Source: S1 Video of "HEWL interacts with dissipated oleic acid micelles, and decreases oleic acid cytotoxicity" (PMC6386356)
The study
The authors mix oleic acid (OA, a fatty acid) with hen egg white lysozyme (HEWL, a cheap model protein that can form amyloid) and examine the mixtures by atomic force microscopy, thioflavin-T fluorescence and circular dichroism. They then test OA, HEWL and their mixtures on SH-SY5Y cells and on mouse neural stem/progenitor cells (NSCs).

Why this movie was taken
It follows live NSCs, grown as neurospheres and transferred to well plates, under three conditions side by side. Left ("Control"): culture medium only. Middle ("OA"): 400 µM OA. Right ("HEWL+OA"): 4 µM HEWL and 400 µM OA. In the paper, OA was shaken at 57°C to make micelles, and HEWL-OA mixtures were generally shaken together before use; the caption does not give the preparation for this movie. Imaging is bright field, with no fluorescent marker shown, although the paper describes NSCs carrying Hes5-GFP and Dcx-RFP reporters. The recording covers 24 hours in 47 frames; no clock or scale bar is printed.

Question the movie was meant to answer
How do the NSCs look and behave over a day in each of the three solutions, and do the conditions differ?

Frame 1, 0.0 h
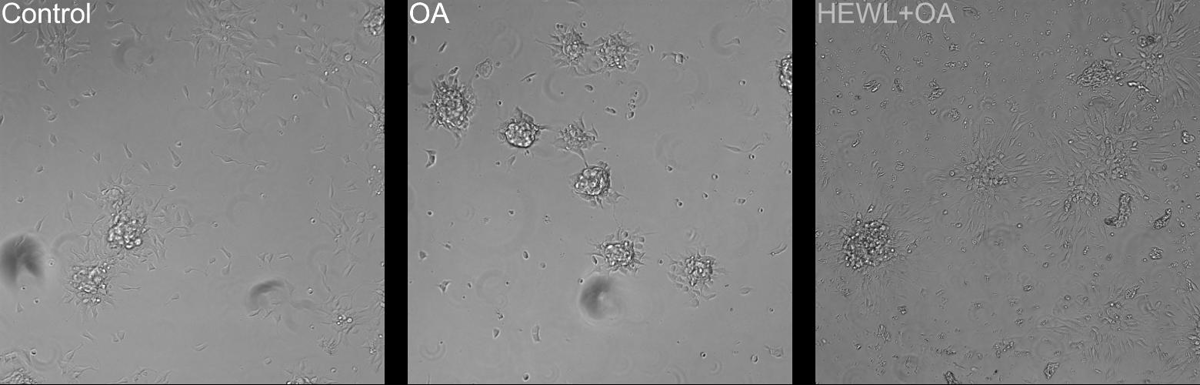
Neural stem/progenitor cells grow as floating neurospheres held together by cell-cell adhesion. Once the spheres settle on a surface they can grip, cells at the rim attach, extend actin-driven protrusions and crawl outward, so the ball flattens into a radial halo. This outgrowth needs intact membranes, energy and a working cytoskeleton, which makes it a sensitive readout of health. Oleic acid is a normal lipid nutrient, but in excess the free fatty acid can insert into membranes and disturb them. The experiment asks whether 400 µM is harmful to these cells, and whether lysozyme mixed with it changes that.

Attachment and migration are already under way. In control, two spheres keep bright, rounded cores while spindle-shaped and triangular cells leave them and scatter, and other colonies near the field's edges are already flat. With HEWL+OA, cells radiate from several flattened colonies and one sphere stays compact. Fine particles carpet the dish between them, with larger granular clumps; neither other well has this carpet, so it is probably settled protein-lipid aggregate. With OA alone, spheres are compact with short, spiky rims, and isolated bodies are about as numerous as in control (49 against 59) but mostly shorter and rounder. That could be early injury, if exposure preceded this frame, or simply less spreading beforehand. Because the wells start unequal, each is best judged against its own beginning; bright field cannot report stem or neuronal identity.

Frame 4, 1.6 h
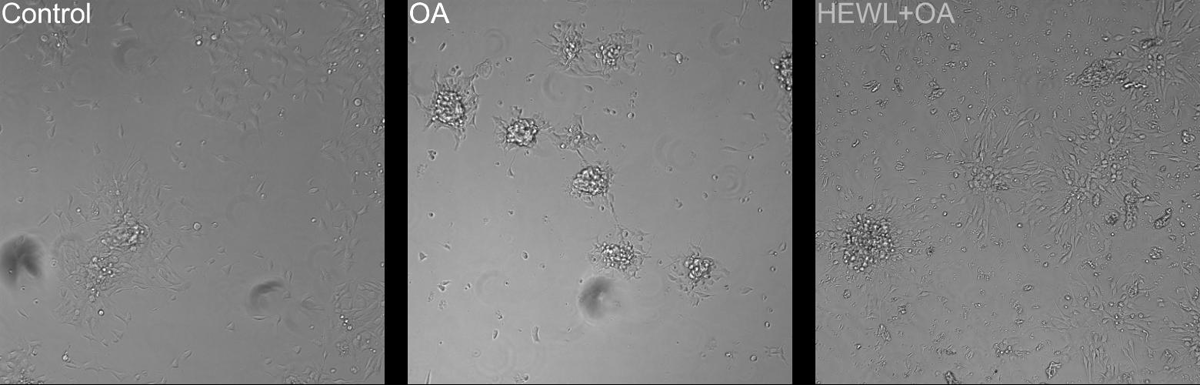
The control cells keep turning adhesion and actin-driven protrusion into net movement. The two neighbouring spheres lose height and rounded outline as cells leave them, and their halos now meet. Scattered cells change shape and position every half hour; slightly softer contrast hides some of them, but not this reshuffling.

In OA alone, lone cells and neurospheres part ways. Most isolated cells have stopped: 29 of 49 keep the same place and form from 0 to 1.6 h, against 6 of 59 in control. One elongated cell shortens into a compact body, as expected if its adhesions or cortex are failing. Granular patches appear beside two of these cells, possibly shed membrane or cell remnants, though settled lipid is not excluded. Probably excess fatty acid is disturbing membranes, but death is not shown. The spheres still protrude: rim cells of the upper-left sphere and of its right-hand neighbour reach out longer arms, and a faint strand between the middle and lower spheres thickens.

With HEWL+OA, spindle cells extend farther from the flattened colonies, and the compact sphere loosens slightly. One granular clump beside the right-hand colonies splits in two, perhaps pulled by the cells touching it. These cells remain motile despite the same nominal OA dose, perhaps because lysozyme reduces free OA, which bright field cannot test.

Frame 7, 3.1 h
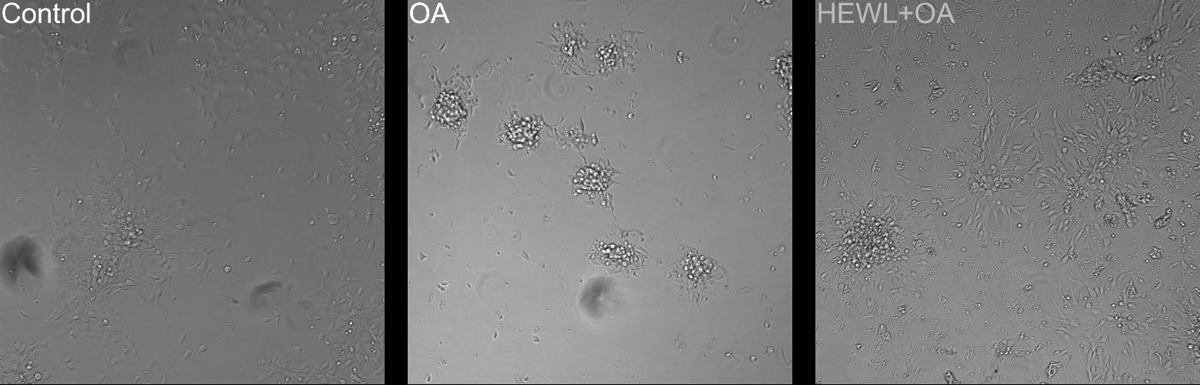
The control spheres keep converting into a flat sheet, as cells gripping the substrate pull away faster than cell-cell adhesion can hold the balls together. The upper core is still compact at 2.1 h, then loosens into separate cells by 3.1 h, with spindle cells filling the shared halo. A few refractile round cells remain, either dividing, loosely attached or dying; bright field cannot say which.

In OA alone, the spheres do not migrate apart, but their cells stand out as rounder, separate beads, and the small spread cluster between two spheres draws in some of its arms. This fits weakening adhesion and cortical control, probably from membrane stress. The upper-left sphere keeps long rim arms, and the strand below the middle sphere persists, so the change is uneven.

With HEWL+OA, outgrowth continues: a leading cell ahead of the central colony stays tied to it by a long thin process, and the compact sphere sends more cells from its rim. The split granular clump is drawn out where cells touch it, and a dense rod tilts toward a colony, while clumps without neighbouring cells stay fixed. Crawling cells are therefore probably pulling on inert aggregates, although some clumps could also contain cells.

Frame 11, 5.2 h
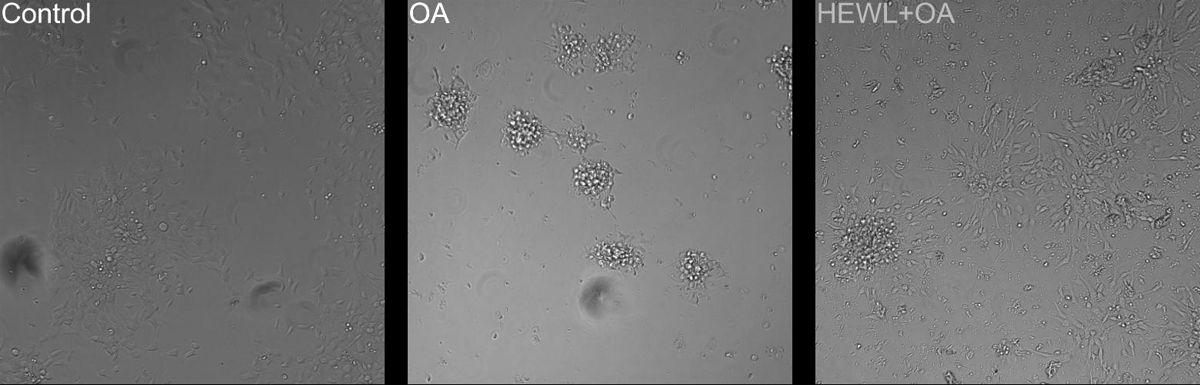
The control neurospheres have almost finished becoming a sheet. Both cores break up into loose groups as cells crawl out between them, and rim cells stretch and realign every half hour. Large, smooth round cells now appear among the flat ones. One near the lower rim at 4.7 h is replaced by an irregular, lobed body at 5.2 h, while another rounds up nearby. Mitotic rounding, when a cell releases its grip to divide, is a likely cause, but blebbing death could look similar at this interval.

In OA alone, the spheres stay where they were and their cells bead up further. The small cluster between two spheres loses most of its arms, though some longer rim processes survive, chiefly on the upper-left sphere. The slow retraction suggests progressive loss of adhesion rather than sudden lysis.

With HEWL+OA, spindle cells fan out beside the upper clumps and from the compact sphere, whose core persists. The leading cell ahead of the central colony has broken free: its long tether shortens between 3.7 and 4.7 h and is drawn up toward it, and the cell now sits as a branched body among the particles. Releasing the rear is what lets a crawling cell leave its colony, so this is migration continuing, not retraction.

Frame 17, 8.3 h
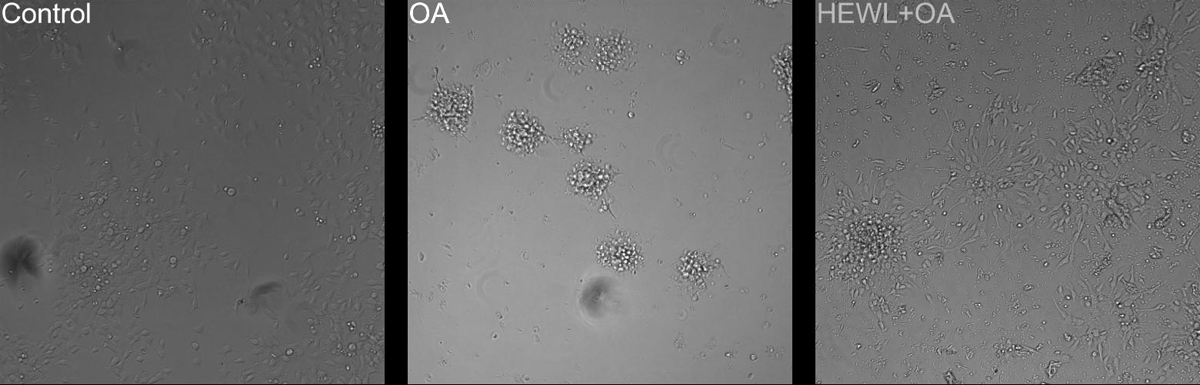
In OA alone, injury is uneven: most spheres lose hold of the substrate while one keeps sending out cells. The elongated lower sphere draws in its spiky rim and becomes nearly round by about 7.3 h, while fine granules gather where its thin processes had been. Processes that break up in place, rather than being neatly withdrawn, suggest membrane and cytoskeletal damage. The small cluster between two spheres also loses its arms, and about 43 of 49 isolated bodies no longer move at all, so many may be dead, though no viability marker proves it. The upper-left sphere behaves differently. A bipolar cell at its right rim stretches out a long process by 6.8 h and separates from the sphere by 7.8 h, and other arms persist. The tapered process below the middle sphere also holds.

The control cells remain a thin, shifting sheet. A smooth round cell at 5.7 h becomes a pair of smaller cells half an hour later, which supports division as one cause of rounding.

With HEWL+OA, the compact sphere flattens and widens as cells leave its edge, and cells beside the right-hand colonies keep reshaping the clump they touch. Continued traction here, with the same nominal OA dose, fits lysozyme limiting OA's harm, though the mechanism is not visible.

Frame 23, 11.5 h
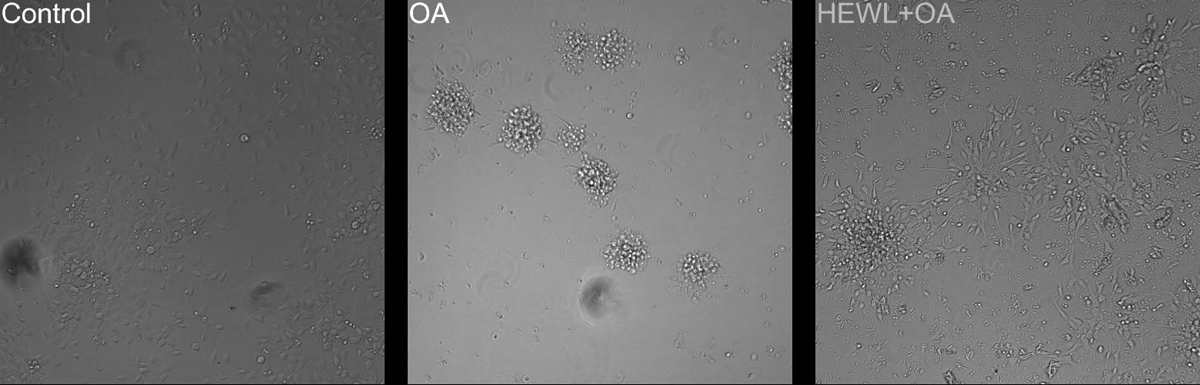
In OA alone, some spheres retract while others begin to reach out again. The middle sphere loses its last long foothold: the tapered process beneath it holds until about 10.4 h, then the cells at its base draw up into the sphere by 11.5 h, leaving a small elongated piece behind. Cell-cell adhesion and some contractility probably pull the mass together once grip on the substrate fails. Meanwhile cells at the upper-left sphere's rim extend and shift from about 9.9 h, and its right-hand neighbour puts out thin processes by 10.4–11 h. These cells must have working actin and some grip, so loss of adhesion is neither uniform nor final. Smooth, pale, rounded bodies at some rims could be membrane blebs or swollen cells, but lysis is not shown. The lower-right sphere keeps its granular fringe and a shortened side process.

With HEWL+OA, cells still exert traction: the left sphere's outline breaks into radiating strands as its core spreads, while cells of the central colony hold a clear radial array.

The control cells remain dispersed and keep rearranging, but near the site of the lower core some regather into a compact patch by 11 h, so cell-cell contacts can still re-form in a spread sheet.

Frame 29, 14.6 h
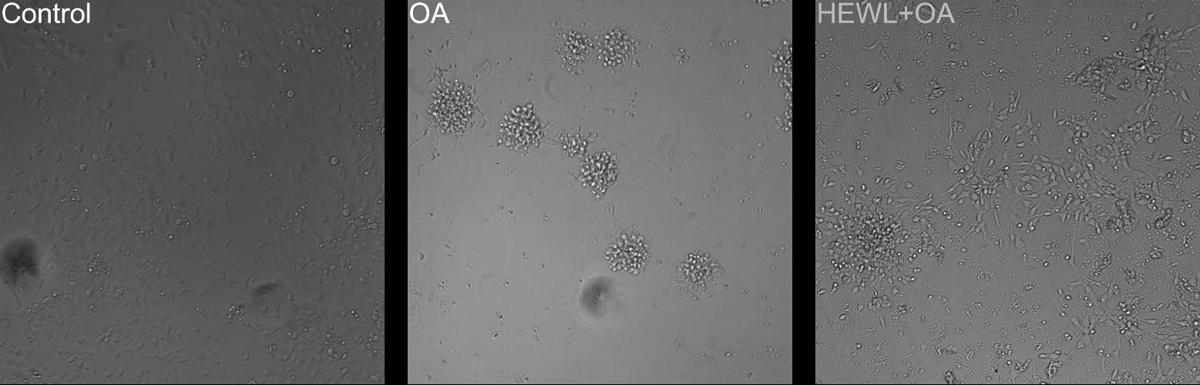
In OA alone, some cells regain the ability to crawl. From about 12 h a group of elongated cells streams out from the upper-left sphere, and by 14.1 h the farthest lie most of a sphere's diameter beyond its rim. The small piece left below the middle sphere also behaves like a living cell: it lengthens, links to the lower sphere by a thin process from about 12.5 h, and bends as that link persists. The middle sphere grows new side processes from about 13.6 h. It moves up against the small cluster, while a strand still ties that cluster to the sphere on its other side. Tension along such bridges probably draws them together, though loose anchorage could allow drift. The lower-right sphere lengthens its side process but keeps its granular fringe. Every sphere keeps its core, so only a minority of cells leaves.

With HEWL+OA, the central colony's radial array breaks into scattered spindle cells, and more round cells surround the left sphere's persistent core. Migration continues, but rounding could mean division, weak attachment or injury.

The control's regathered patch disperses between 12.5 and 13.6 h, leaving a few small refractile bodies behind, so it was a passing contact and not a new sphere.

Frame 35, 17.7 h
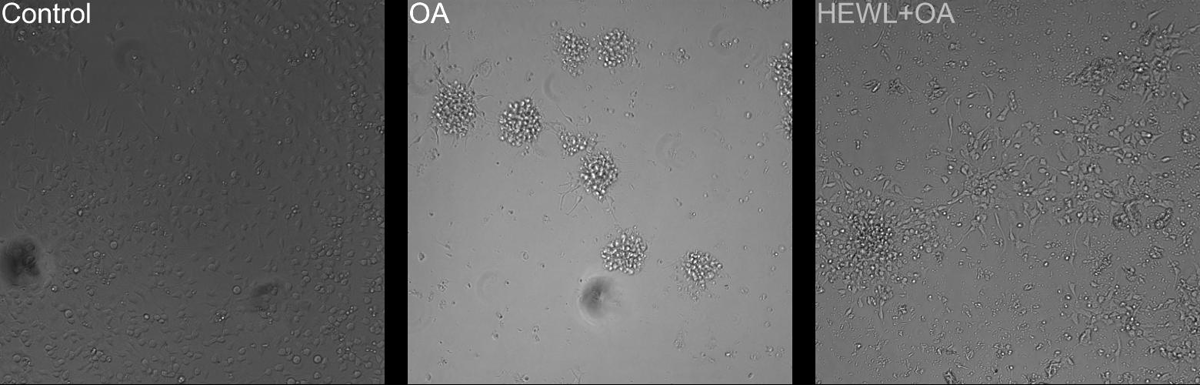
In OA alone, the surviving neurosphere cells multiply their protrusions. The upper-left sphere sends several long processes from its rim, and one reaches its right-hand neighbour at about 16 h. The middle sphere's side processes lengthen and branch, and a bipolar cell crawls free beside the small cluster from about 16.7 h. Such growth needs living cells with working actin and some grip. Perhaps survivors are storing OA in lipid droplets or metabolizing it, but neither can be seen. The cell between the middle and lower spheres fares worse: its compact body turns pale and vesicular by 17.7 h, as a separate process from the middle sphere grows down to meet it, which suggests that it is dying or breaking up. Recovery is uneven in other ways too. The lower-right sphere loses its long side process after 16.2 h, most isolated bodies stay motionless, and every sphere keeps its core.

With HEWL+OA, spindle cells and strands still spread from the left sphere, but more of the scattered cells are short or round. Any protection is therefore not clearly complete. The control sheet also shows many round cells, partly because contrast sharpens, so rounding alone cannot be blamed on OA.

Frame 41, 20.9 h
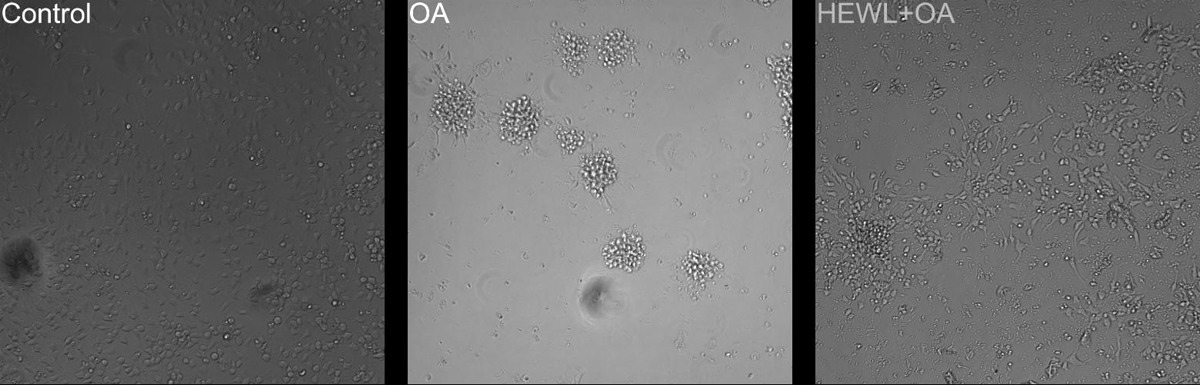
In OA alone, a few cells now leave the middle sphere altogether. An elongated cell stands clear of its lower-left rim by 18.3 h, and a second, branched cell separates by 19.8 h but shortens and returns toward the rim by 20.9 h. These cells can pull free of their neighbours, but they travel only a short way. The bridging cell does not recover. Its thin link to the lower sphere is last seen at about 19.3 h, and its body stays in place as a pale, vesicular remnant, probably a cell that has broken down. The processes that reach it belong to the middle sphere. The upper-left sphere keeps outlying cells and remains tied to its right-hand neighbour by processes, and tension along such links probably explains why the two sit closer than before. The spheres' cores remain.

With HEWL+OA, traction is still strong: spindle cells pulling on the right-hand clump draw it out into a long, tapered body, which shows active cells around it but not what the clump is made of. The left sphere's core persists amid radiating strands. Many round cells remain, so protection still looks incomplete.

The control sheet stays dispersed, but round cells are more numerous than at 14.6 h and gather in small groups near one edge.

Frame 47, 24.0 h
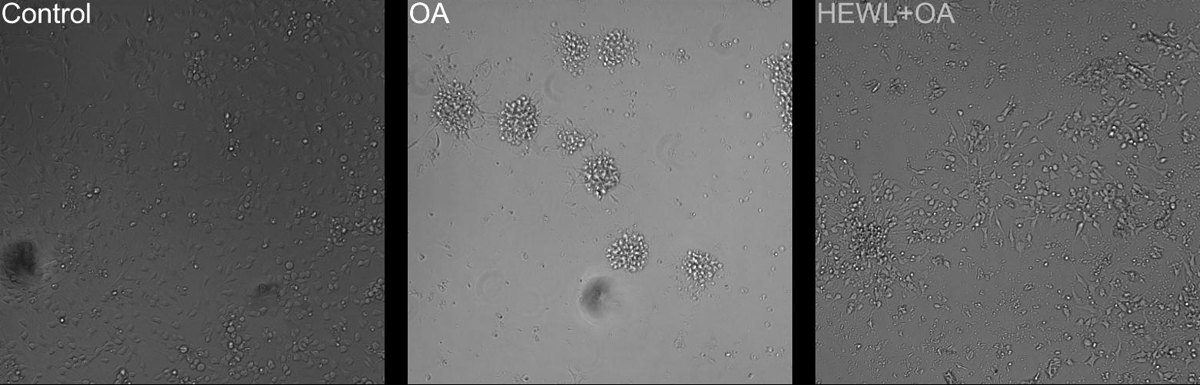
In OA alone, the neurospheres end the day split between active and almost motionless ones. The middle sphere keeps long processes on its left and sends new ones from its right and lower rim by 24 h, while the vesicular remnant below it stays where it was. The upper-left sphere has outlying cells beyond its rim and several thin processes tying it to its right-hand neighbour; their centres lie about a tenth closer than at 11.5 h, probably drawn by tension along these links. The lower-right sphere is practically frozen and keeps its granular fringe, so its cells may be dead or simply immobile. Damage therefore differs between spheres, and even the active ones release few cells.

With HEWL+OA, the left sphere's dark core shrinks and loosens as its cells disperse, although many scattered cells are now short or round. The control sheet stays dispersed, but refractile round cells have increased and form clumps, which could reflect crowding, division, weak attachment or death.

Over 24 h, OA alone coincides with dispersal that is strongly reduced but not abolished, and HEWL+OA with sustained migration. This fits lysozyme limiting OA's effect, but unequal starting wells, no HEWL-only well and no viability marker leave protection and its mechanism unproven.

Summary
Neurosphere cells disperse when substrate adhesion and actin-driven crawling overcome cell-cell adhesion. Control cells did this fastest: two spheres with rounded cores at 0 h had merged halos by 1.6 h, nearly became a sheet by 5.2 h and stayed dispersed to 24 h, with a brief regathering at 11–12.5 h and more clumped, refractile round cells after about 17 h.

In OA alone, most isolated cells hardly moved from the start, while sphere rims still reached out until about 1.6 h. Sphere cells then beaded up and most rim processes shortened by 7–11.5 h. The damage was uneven. The upper-left sphere released a cell at 7.8 h and streamed elongated cells from about 12 h; other spheres grew processes from 10.4–13.6 h, and cells separated from the middle sphere at 18.3–19.8 h. The lower-right sphere became almost motionless, and a bridging cell broke down into a pale remnant. Every sphere kept its core.

With HEWL+OA, spindle cells radiated from several colonies and pulled granular clumps about, and the compact left sphere spread slowly. By 17.7–24 h its core had loosened, but many cells were short or round. OA probably weakened grip or cortical control through membrane stress, and lysozyme may have lowered free OA; neither mechanism is visible.

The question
The conditions differ, and the movie answers the question partly. Control spheres disperse within hours, OA spheres keep compact cores for 24 h and release few cells, and HEWL+OA cells keep migrating. HEWL+OA resembles control more than OA alone, but it is not identical, since a core persists and many cells become short or round.

Protection by lysozyme is plausible but unproven. The wells already differed at 0 h, each condition appears in one field, and there is no HEWL-only well. Bright field shows neither viability nor cell identity. Some OA cells were clearly alive at 24 h, but most isolated ones gave no sign of it.

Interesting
1. OA spheres only micrometres to a few diameters apart differ: the upper-left and middle ones regrow processes and shed cells, while the lower-right one freezes. Survivors may adapt by storing or oxidizing OA, or start healthier. I am confident of the difference but not its cause. Lipid-droplet dye, DGAT or CPT1 inhibitors, and OA washout would test this.

2. Isolated cells in OA seem more vulnerable than sphere cells: 29 of 49 are motionless over the first 1.6 h and about 43 of 49 by 8.3 h, against 6 of 59 control cells over the first 1.6 h. Spheres could shelter inner cells, share out the OA or provide survival contacts. Confidence is moderate, since lone cells were small from the start. Live/dead imaging of single cells and spheres at matched OA per cell would help.

3. Fine particles carpet only the HEWL+OA well and stay fixed except where cells work. If they are lysozyme–OA aggregates, they may hold OA out of solution. The dose is 100 OA per lysozyme, whereas equine lysozyme complexes hold 11–48 [PMC3832479], so soluble binding of that kind could not take up all of it. The same complexes are cytotoxic to mammalian cells, so benign behaviour here was not a given. Free-OA and particle-composition measurements, caspase imaging, the Hes5/Dcx reporters and a HEWL-only well would separate sequestration from delayed toxicity behind the late shorter, rounder cells.

